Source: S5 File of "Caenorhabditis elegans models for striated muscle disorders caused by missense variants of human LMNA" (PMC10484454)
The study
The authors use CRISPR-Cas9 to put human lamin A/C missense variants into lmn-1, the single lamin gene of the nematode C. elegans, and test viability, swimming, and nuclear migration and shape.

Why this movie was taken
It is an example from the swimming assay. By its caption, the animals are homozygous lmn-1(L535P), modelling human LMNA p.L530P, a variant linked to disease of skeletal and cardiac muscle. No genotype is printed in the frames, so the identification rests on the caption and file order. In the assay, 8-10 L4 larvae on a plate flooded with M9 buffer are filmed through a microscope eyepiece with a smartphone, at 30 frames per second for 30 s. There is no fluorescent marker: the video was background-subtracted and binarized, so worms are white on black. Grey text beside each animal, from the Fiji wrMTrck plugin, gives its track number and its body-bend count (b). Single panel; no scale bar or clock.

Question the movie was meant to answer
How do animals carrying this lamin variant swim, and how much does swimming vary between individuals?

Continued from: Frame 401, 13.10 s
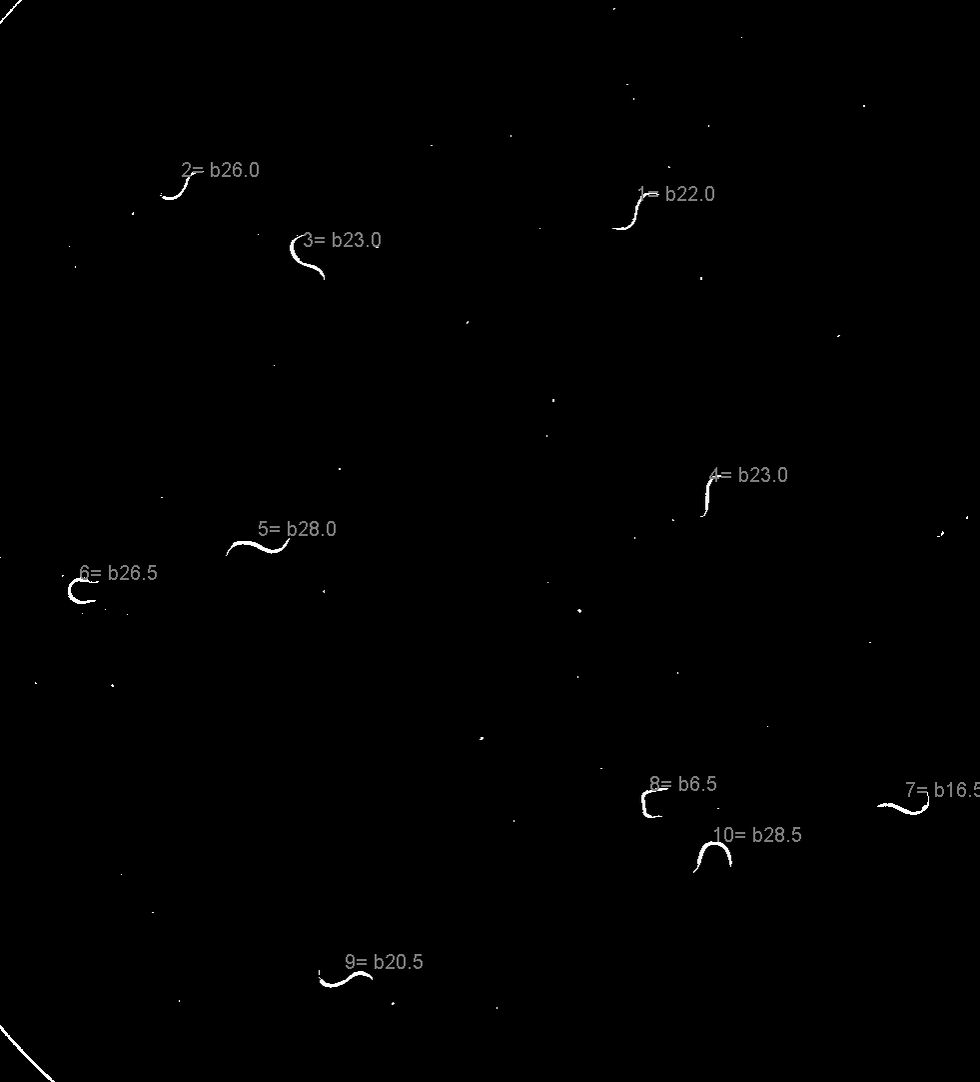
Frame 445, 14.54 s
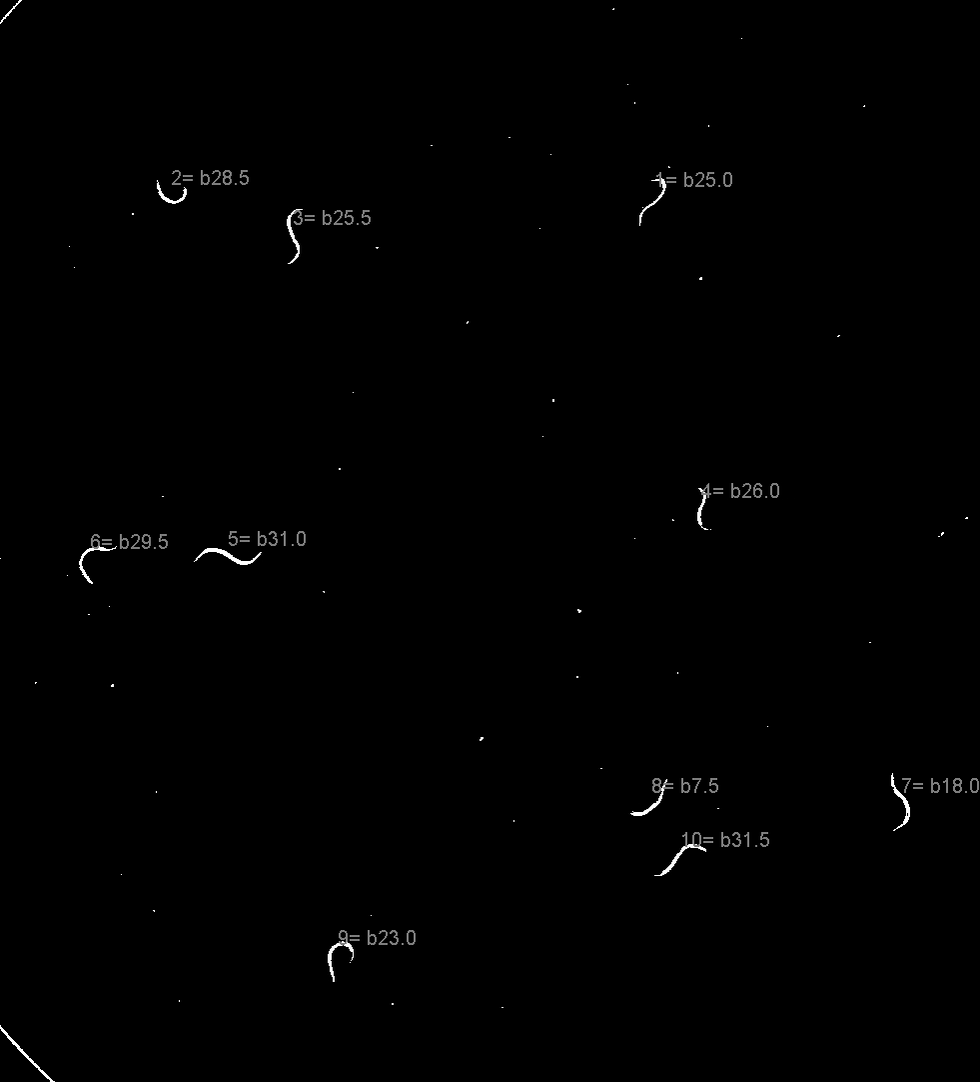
Worm 8's motor circuit finally switches sides. The larva straightens most of its C by 13.33 s but keeps a hook at one end, bends back into a C on the same side by 14.05 s, then is nearly straight at 14.31 s and curved the opposite way by 14.54 s. This refines the earlier reading: the opposing motor neurons and muscle can take over, but do so late and irregularly (0.7 cycles per second).

Worm 7's slow rhythm again follows a deep turn. It coils by 13.59 s and stays curled through 13.82 s, with its count unchanged until 14.05 s, then bends to alternate sides along a new body axis. That fits reorientation better than muscle failure. Worms 2 and 9 also ring but reopen within about 0.25 s and average 1.7, so brief coiling need not stop the rhythm.

Worms 1, 4, 5, 6 and 10 hold 2.1, still without fatigue. Worm 4 again looks short and straight while counting, consistent with a roll.

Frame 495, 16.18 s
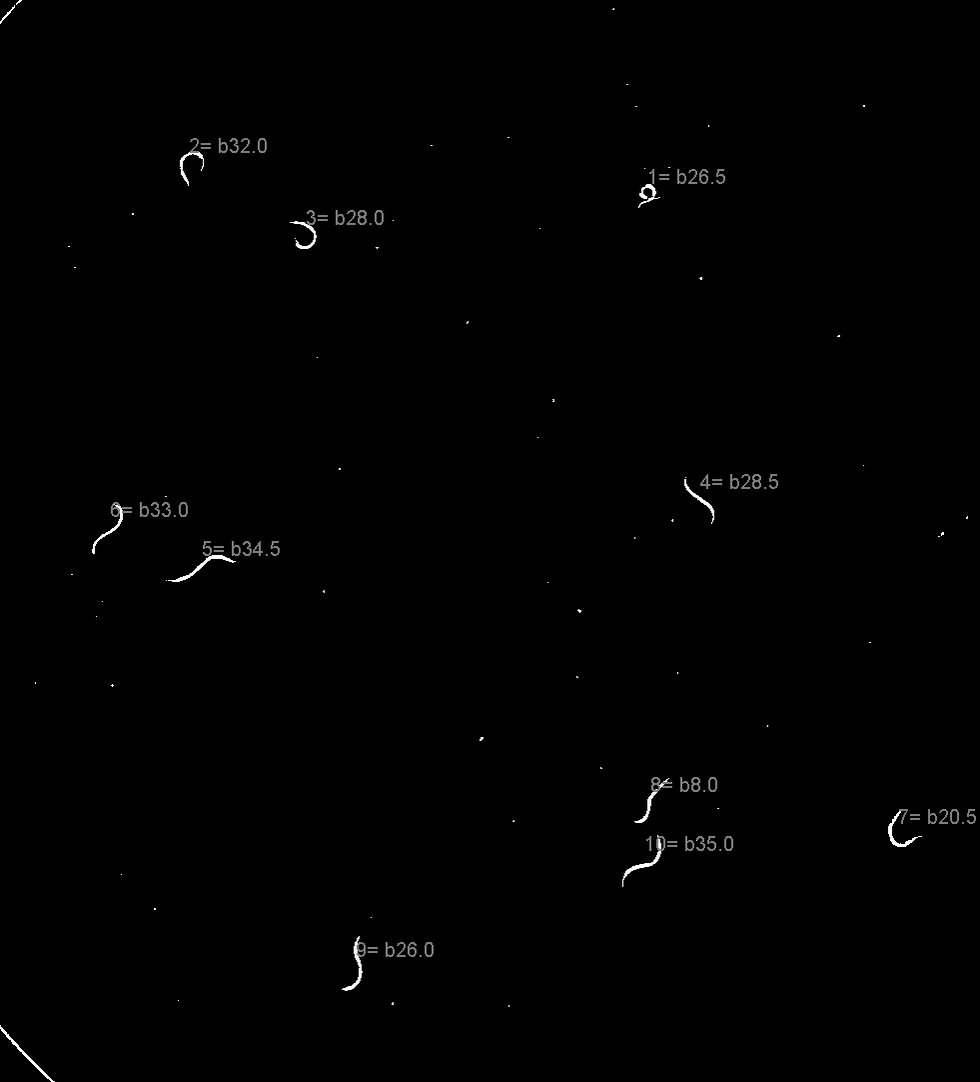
Slow switching in worm 8's motor circuit now appears on the side it had just adopted. The larva keeps a hook at the same end through 15.92 s with its count fixed at 7.5, then loosens into a shallow S, adding only 0.5 in 1.64 s. Unless it rolled, either side can become stuck, so poor hand-over between the two sides fits better than a fixed dorsal or ventral bias.

Worm 1 slows again, to 0.9 cycles per second. It holds one almost unchanged shallow S from about 15.1 to 15.5 s, then curls one end straight into a coil that is closed by about 15.8 s and tightens. Its rhythm stops before the coil, so hidden bends cannot explain all the slowing; a command to pause and then turn is a reasonable guess.

Worm 3 resumes ringing and drops from its earlier 2.4 to 1.5, travelling little: deep bends probably cost each cycle time. Worm 4 curls, reopens and also averages 1.5. Worms 2, 5, 6 and 10 hold 2.1 and advance, still without fatigue.

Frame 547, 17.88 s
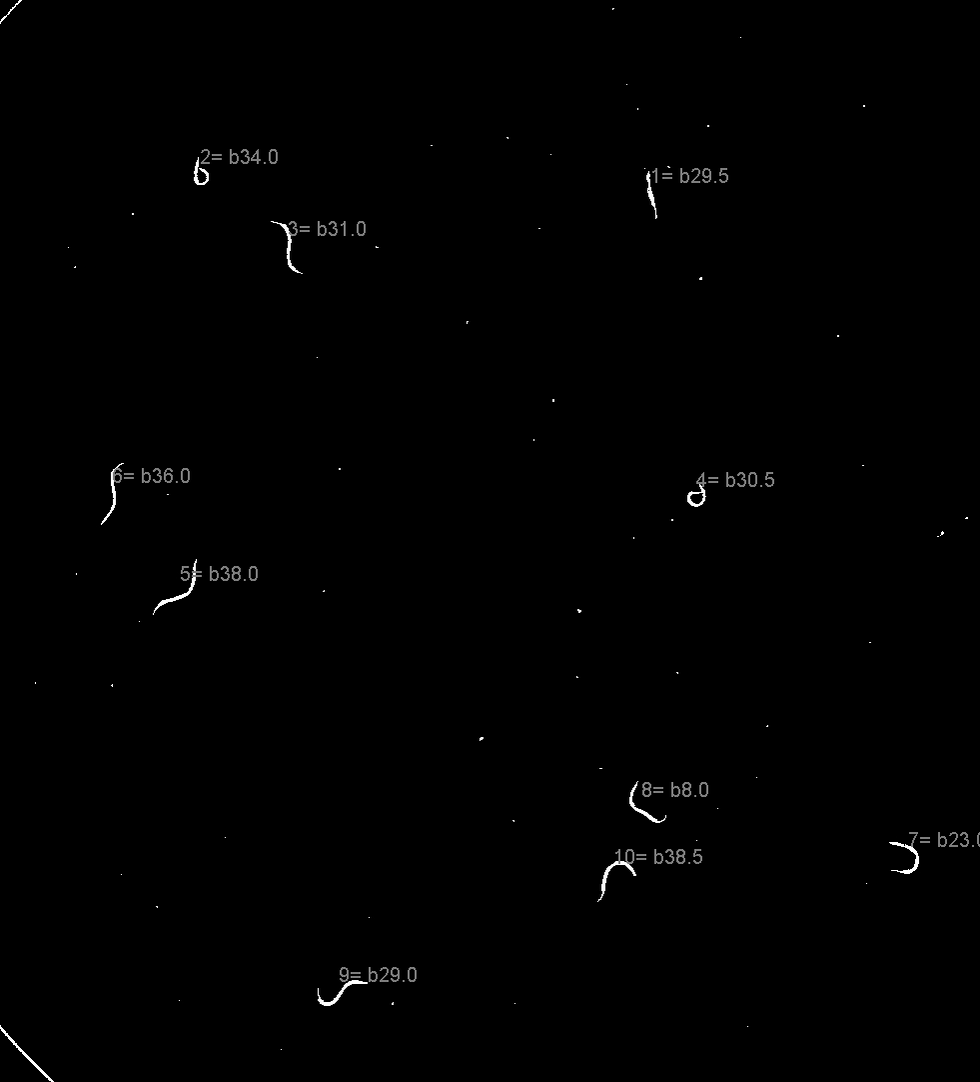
Worm 8's motor circuit completes no countable cycle, staying at 8.0 for all 1.70 s, although its muscle shortens and releases strongly. Its shallow S deepens into a C by 16.74 s, winds into a tight coil by 17.33 s, then is a flattened loop at 17.59 s and an open curve with one hooked end by 17.88 s. The larva comes out with its body axis swung by about 70 degrees, so this coil acts as a turn. Slow winding followed by release within about 0.3 s points to a late hand-over between dorsal and ventral drive, or to a turning command, rather than to contracture, though the coil may hide small bends.

Worm 1 uncoils by 16.47 s and regains 1.8 cycles per second. It looks short and nearly straight while counting, so it has probably rolled and its bends point toward the viewer; this is not weakness.

Worms 2 and 4 average 1.2, pausing during tight coils; worm 4 gains nothing from 16.74 to 17.33 s. Worm 3 still nearly rings but returns to 1.8, so deep bending need not slow it much. Worms 5 and 10 hold 2.1 and still travel, without fatigue.

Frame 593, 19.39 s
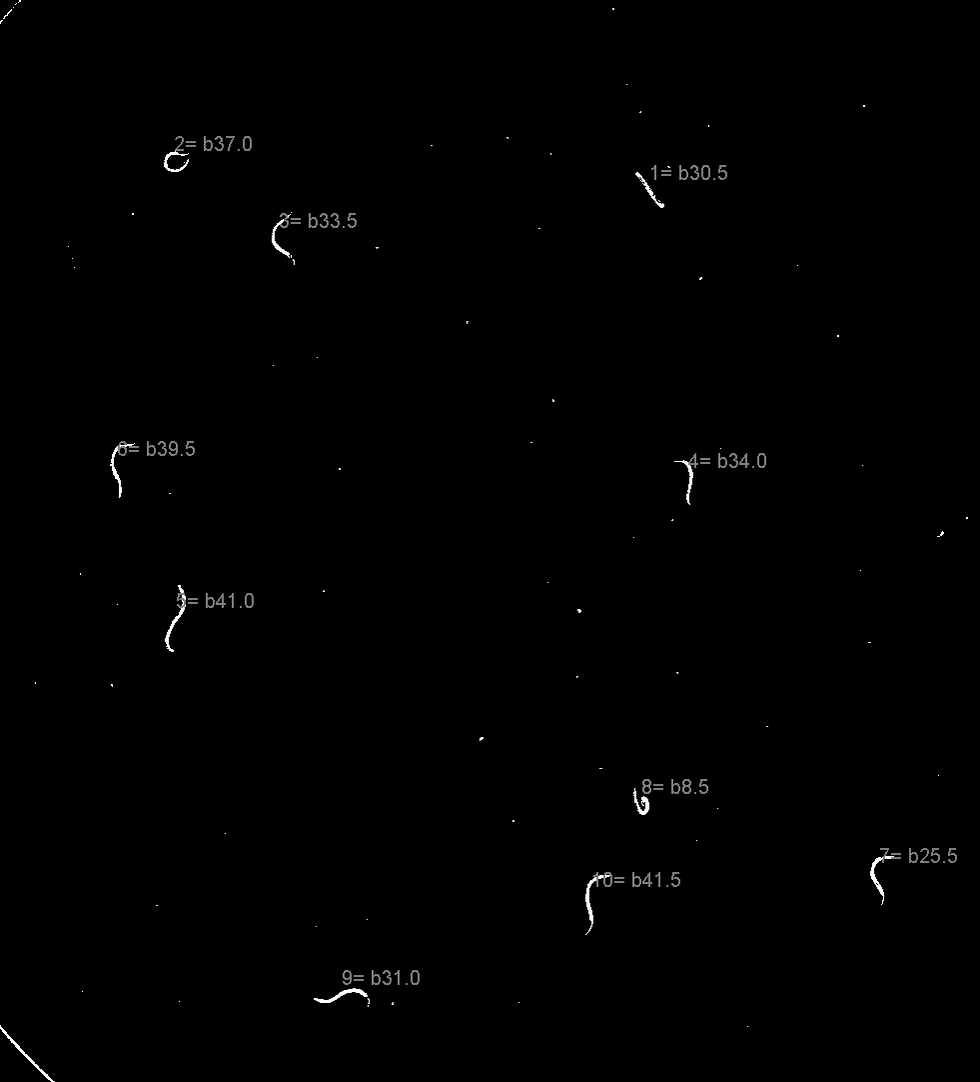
Worm 8's motor circuit does engage the opposing side, but only briefly. Its hook closes into a loop at 18.14-18.37 s, opens into an S by 18.64 s with the hooking end bent the other way, then that end curls back to the original side at 18.90 s and winds into a tight spiral by 19.39 s. The larva gains just 0.5 count in 1.51 s. Hand-over is therefore not only late but short-lived, suggesting weak or poorly sustained opposing drive; repeated voluntary turning remains possible.

Worm 1's count stays at 30.5 from 18.37 s. It shrinks to a short silhouette, then appears as a small narrow loop, a hairpin and a straight line, as expected if it rolled and coiled edge-on, so its slowing may be partly hidden bending.

Worm 9 coils without a count, then resumes shallow waves after 18.64 s. Worm 4 recovers from its pause to 2.3 cycles per second with open C-bends, and worm 2 returns to 2.0. Worms 5, 6 and 10 hold 2.0-2.3, still without fatigue.

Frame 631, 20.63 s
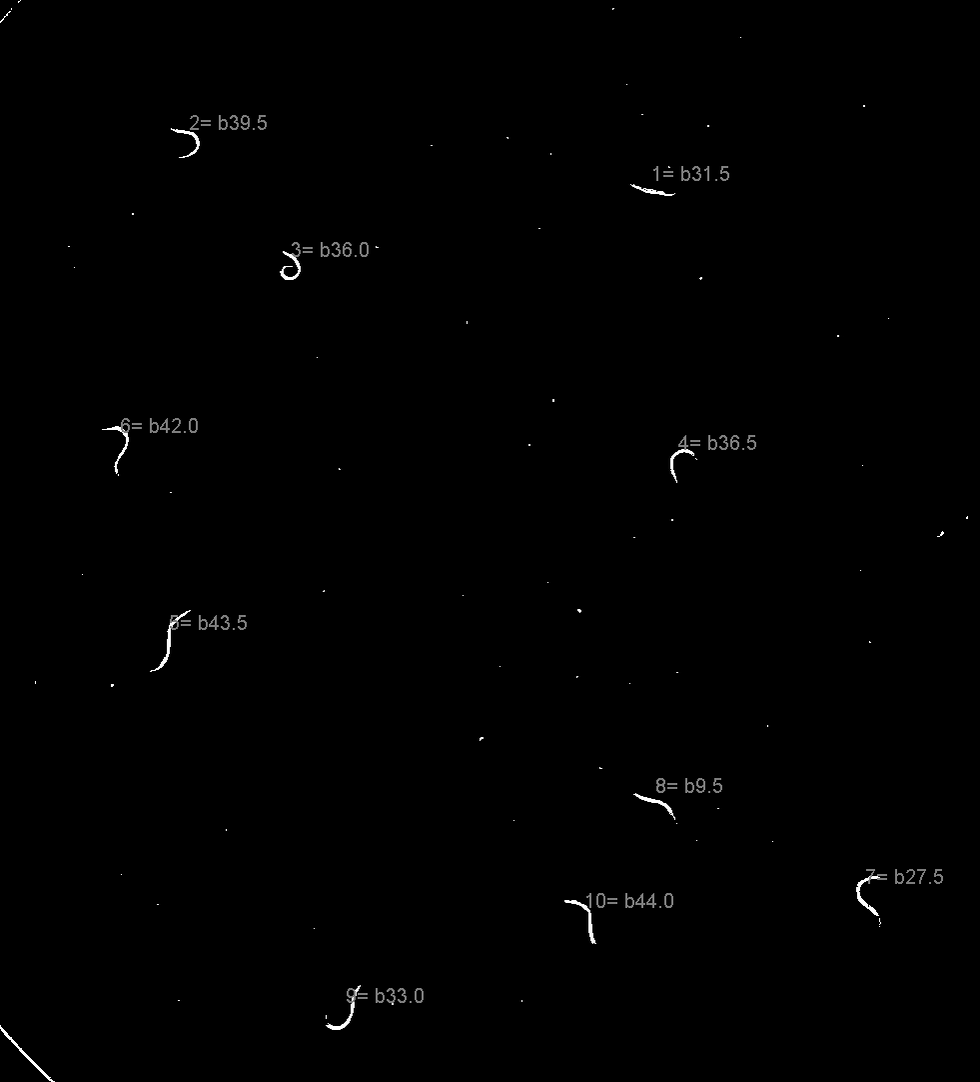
Worm 8's motor circuit releases its coil but again fails to follow it with strong alternation. The spiral is a narrow loop at 19.59 s and an open, kinked wave by 19.81 s. One end re-hooks until 20.21 s, then only shallow S-bends follow, with 1.0 count in 1.24 s and almost no travel. This coil-then-shallow sequence, also seen earlier, suggests poorly sustained alternating drive, since the same muscle coils tightly moments before; a prolonged turning state remains possible.

Worm 1 stays short and nearly straight, lengthening only slightly by 20.63 s, so its 0.8 count per second is probably low partly because it lies edge-on.

Worm 3 reverses its C-bend about every 0.2 s until 20.21 s, advancing about a third of a body length before curling deeply. It and worms 2, 4, 5, 6 and 10 all average 2.0, without fatigue. Since the start, nine larvae average 1.3-2.1 and worm 8 only about 0.5, making worm 8 an outlier in this sample.

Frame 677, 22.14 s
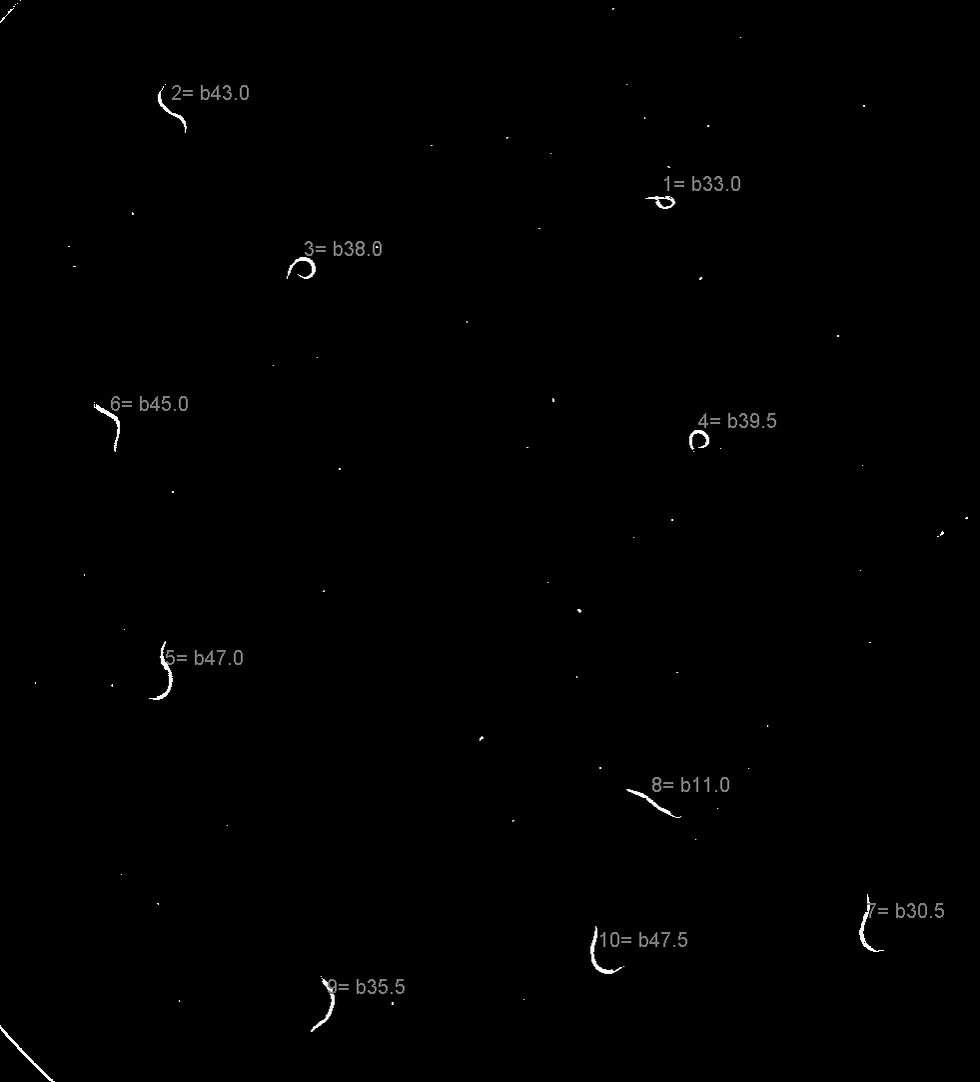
Worm 8's motor circuit now alternates weakly without falling into a coil. It adds 1.5 counts in 1.51 s (1.0 per second), but stays nearly straight apart from a slight hook at 21.65 s, and barely moves. Its silhouette averages only about four-fifths of its usual length and dips to about two-thirds, so the larva has probably rolled partly and some bending points toward the viewer. Low alternating drive or partial dorsal-ventral co-contraction may add to this. Because the same muscle coils tightly at other times, lost contractile capacity is less likely.

Worm 7's circuit runs smoothly, reversing its C-bend about every 0.25 s at 2.0 cycles per second and travelling about 0.4 body length, so its earlier slow spells left no lasting deficit.

Worm 3 gains no count while it coils and unwinds until 21.12 s, then alternates at 2.0 per second: the coil interrupts its rhythm without slowing the cycles that follow. Worm 1 stays foreshortened and folded, so its rate of 1.0 remains uncertain. Worms 2, 4, 5, 6 and 10 hold 2.0-2.3, still without fatigue.

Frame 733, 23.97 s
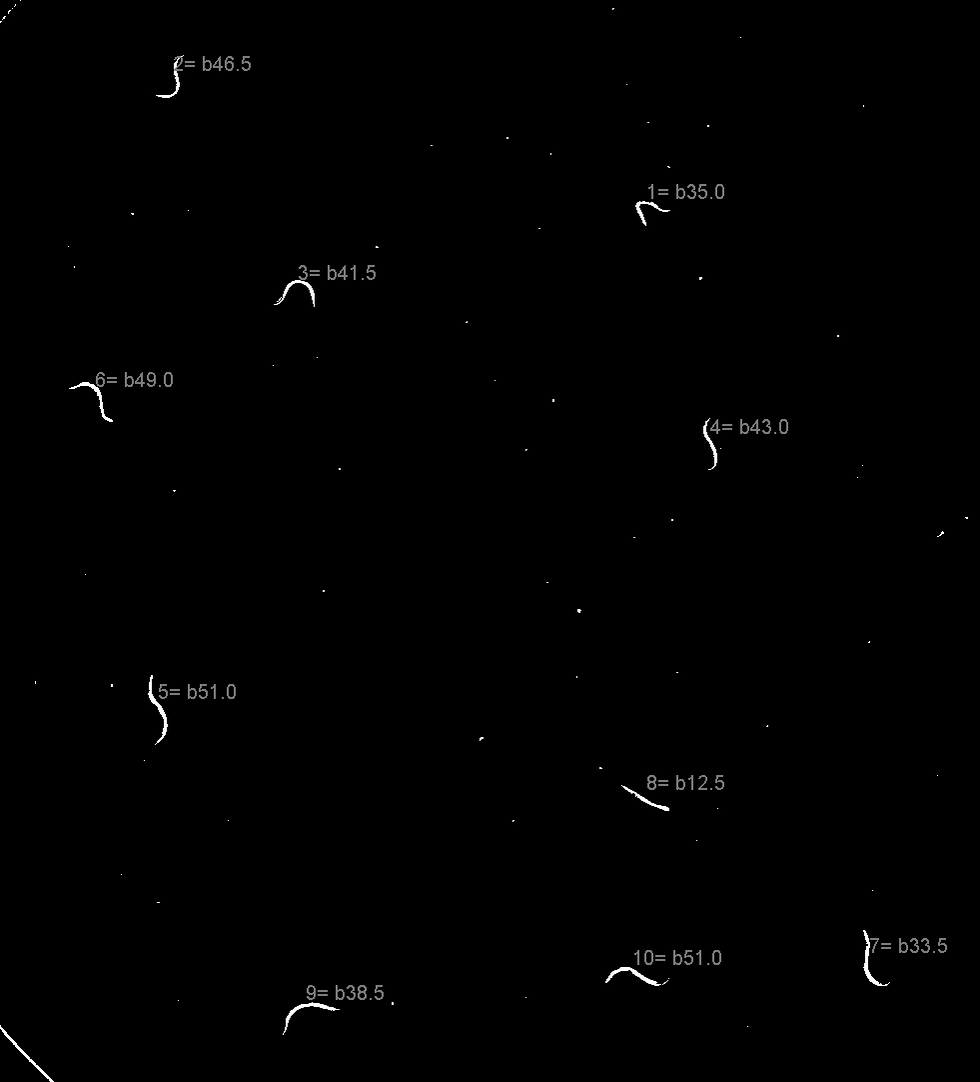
Worm 8's motor circuit can still produce a clear bend but does not build on it. One end arches by 22.43 s, the body is nearly straight at 22.76 s, and only shallow waves follow. It adds 1.5 counts in 1.83 s (0.8 per second) with almost no travel. A bend made and released within about 0.3 s argues against locked muscle and fits poorly sustained alternating drive. Its silhouette is longer than before but still shortens at times, to about three-quarters, so a partial roll may hide some bending.

Worm 1 alternates between loops and open hooks or S-shapes, ending as a hairpin, so its muscle still bends strongly at 1.1 counts per second. Worm 3 opens its ring by about 22.3 s, curls again, and pauses its count as its body axis swings round by 23.35 s, then alternates again, consistent with a turn. Worms 7 and 9 average 1.6; worms 2, 4, 5, 6 and 10 hold 1.9-2.2, still without fatigue.

